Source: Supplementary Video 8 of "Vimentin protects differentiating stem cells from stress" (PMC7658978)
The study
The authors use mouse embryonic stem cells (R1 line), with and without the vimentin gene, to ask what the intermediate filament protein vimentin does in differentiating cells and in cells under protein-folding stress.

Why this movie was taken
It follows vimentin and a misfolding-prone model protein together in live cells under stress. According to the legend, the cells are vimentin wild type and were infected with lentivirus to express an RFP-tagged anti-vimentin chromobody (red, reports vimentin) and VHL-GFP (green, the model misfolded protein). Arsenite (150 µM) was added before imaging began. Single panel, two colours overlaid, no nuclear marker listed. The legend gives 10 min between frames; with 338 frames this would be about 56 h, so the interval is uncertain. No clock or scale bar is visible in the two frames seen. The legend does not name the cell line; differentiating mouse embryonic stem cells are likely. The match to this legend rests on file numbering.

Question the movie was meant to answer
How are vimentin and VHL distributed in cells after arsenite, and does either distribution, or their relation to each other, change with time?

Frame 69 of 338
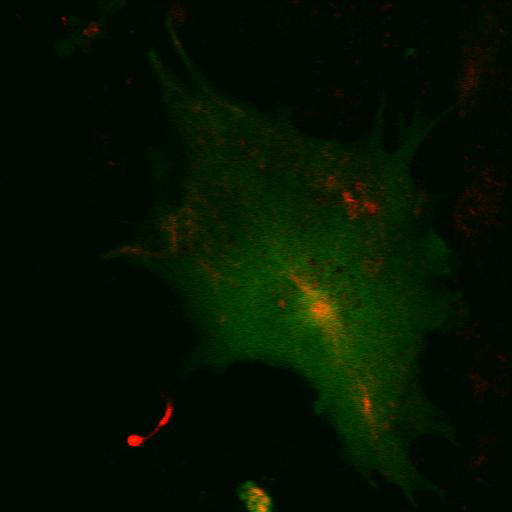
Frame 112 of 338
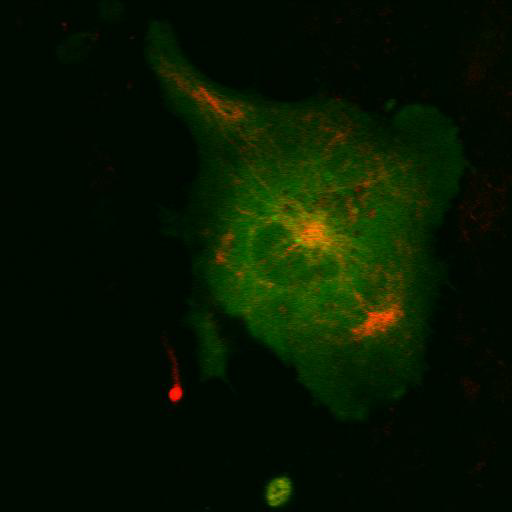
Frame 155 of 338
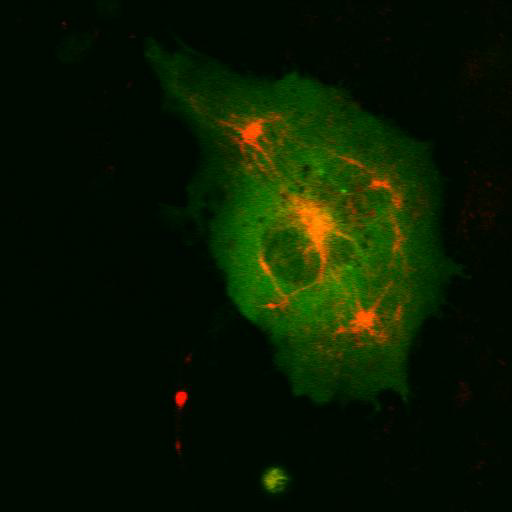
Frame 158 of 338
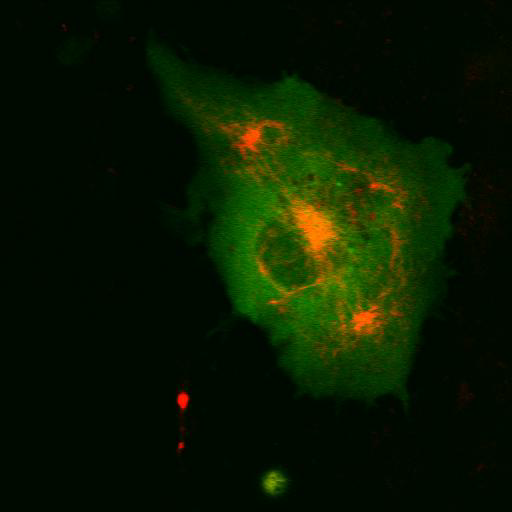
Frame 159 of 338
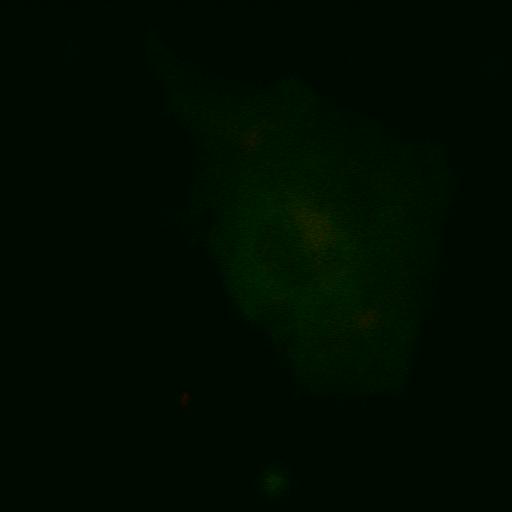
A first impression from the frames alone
Outer vimentin stars seem to form from bundles left in shortening protrusions, then turn back into strands. Frames: a vimentin strand lies in the lower protrusion (68-69), loosens (78) and becomes a dense tangle or star as that protrusion shortens (87-155). A tail bundle (106-116) draws inward and condenses into a second star (126-155). Both later stretch into a rod or strand (183-203) when vimentin aligns along the cell. Known: vimentin is moved along microtubules and can be bundled. Inference: the stars may be slack filament bundles crumpled by local retraction and re-tensioned by elongation, so they would record past protrusions rather than act as cargo-collecting centres. Rising chromobody level or chromobody crosslinking could also produce them.

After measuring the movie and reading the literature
One of two vimentin clumps formed without shortening
In one stressed cell, strands of the structural protein vimentin gathered into two star-like clumps near the cell's corners and later spread out again; one clump followed its shortening protrusion, but the other formed while its tail stayed the same length, so the cause remains untested.

The tests that would settle the cause could not be run: there is one cell with two stars, no microtubule, actin or motor label, and no induced retraction. None of five other movies shows the full cycle in sampled frames.

After arsenite, this cell gathers vimentin beside the nucleus. The first reader noticed two smaller outer stars and proposed that they are slack bundles crumpled by shortening protrusions and later pulled straight. Both stars are real (2 of 2): strands or bundles become stars, then strands again by frames 183-203. No frames are duplicated; frame 159 is dark.

The proposed cause fits one of the two. In the lower protrusion the edge withdrew from 233 to 165 px between frames 72 and 104, and vimentin spread halved from 39 to 20 px. When the edge re-extended to 226 px and withdrew again, the star moved out and back about ten frames late, and its spread rose to 27 and fell to 19 px. That supports the first reader here.

The tail differs. Its edge stayed at 263-267 px from frame 104 to 144 while the bright peak moved inward from 181 to 144 px (frames 112-144) and aspect ratio fell from 4.7 to about 1.4. It re-elongated with the edge again still. Evidence against my reading: whole-cell length dropped from 485 to 428 px between frames 126 and 156 and recovered before restretching; a core-relative threshold showed apparent tail shortening, which I rejected because the core brightens. Zero-lag correlations were mostly absent; one of six, lower edge-to-hub distance, was weakly positive without correction. No lag was tested.

I favour inward withdrawal and bundling from inside the cell, with edge movement added in the lower corner. This is inference. Reporter signal roughly doubles meanwhile, so chromobody or stress bundling may contribute. Cargo collection is undecided: VHL-GFP is 1.01-1.29 times surroundings in the stars, but only 1.21-1.31 at the hub.

The paper reports stress-accelerated vimentin retraction with cell structure intact. Its Fig. 2d shows a star-like tangle tethered to the cage and Supplementary Fig. 1g outer clumped strands, without formation or reversal in what I read. Reversible perinuclear vimentin knots are known in spreading cells, and motors suffice to cluster vimentin. What is left as new is the timing against the edge in one cell.

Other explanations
1. Local retraction crumples slack bundles and elongation re-tensions them (first reader). About 25% for both stars; well supported for the lower one, where spread falls and rises with the edge through two retractions. Against: upper star, tail edge within a few px f104-144 and f168-200; no zero-lag correlation of aspect ratio with own edge or cell length. Whole-cell rather than local shortening would rescue part of it (485 px f126 to 428 f156), but most tail rounding (f120-144) came while length only went 468 to 455.
2. Rising chromobody level, chromobody crosslinking, or stress-driven bundling. About 15% as main cause. For: red rises steadily as stars sharpen. Against: stars loosen at f183-212 while red stays high. Needs endogenous tag; cannot be run here.
3. A separate microtubule-organising or cargo-collecting centre. About 5%. VHL-GFP star/ring 1.01-1.29 with red 2.7-5.1. This does not exclude cargo: the hub ratio is no different (1.21-1.31), and red-to-green bleed was not tested. Organising centre not testable in this movie; other cells' EB3 views show no focus at outer vimentin.
4. Focus or projection change. About 5%. Plane or projection unknown; nucleus and hub stay sharp f126-200.

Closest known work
Nearest opened: PMC7658978 (source, passages and Fig. 2): same cells, vimentin retraction and a peripheral tangle in Fig. 2d. Left as new: timing of formation and reversal against the edge, in 2 stars of 1 cell. PMC6590062 (opened in passages): transient vimentin knots and rings near nuclei in spreading cells that vanish within hours; same in reversible dense vimentin balls, differs in being perinuclear and without edge tracking. PMC12237251 (opened in passages): engineered motor recruitment clusters vimentin centrally or peripherally; shows motors suffice, differs in being induced. Search openings only, not opened: PMC9235546 (stress-induced vimentin condensation), PMC4458873 (oxidant-driven reorganisation through C328), PMC12127793 (peripheral vimentin laterally constrained).

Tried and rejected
Relative-threshold tail edge gave an apparent tail shortening (bg-relative 0.4: 223 px f102 to 158 f144; 0.25: 224 to 185), against my reading. I rejected it because its reference is the core GFP, which brightens, and it hits a 224 px range limit; absolute thresholds at three levels do not show it for f112-144, though at bg+18 one later sample (f160, next to the dark frame f159) reads 226. First script failed. A third, right-hand thickening at f147-156 was inspected only by eye and not used. Folder other5 unavailable. Tests needed but not possible here: more cells, endogenous tag, microtubule or actin label, induced retraction. A lagged correlation was not run.

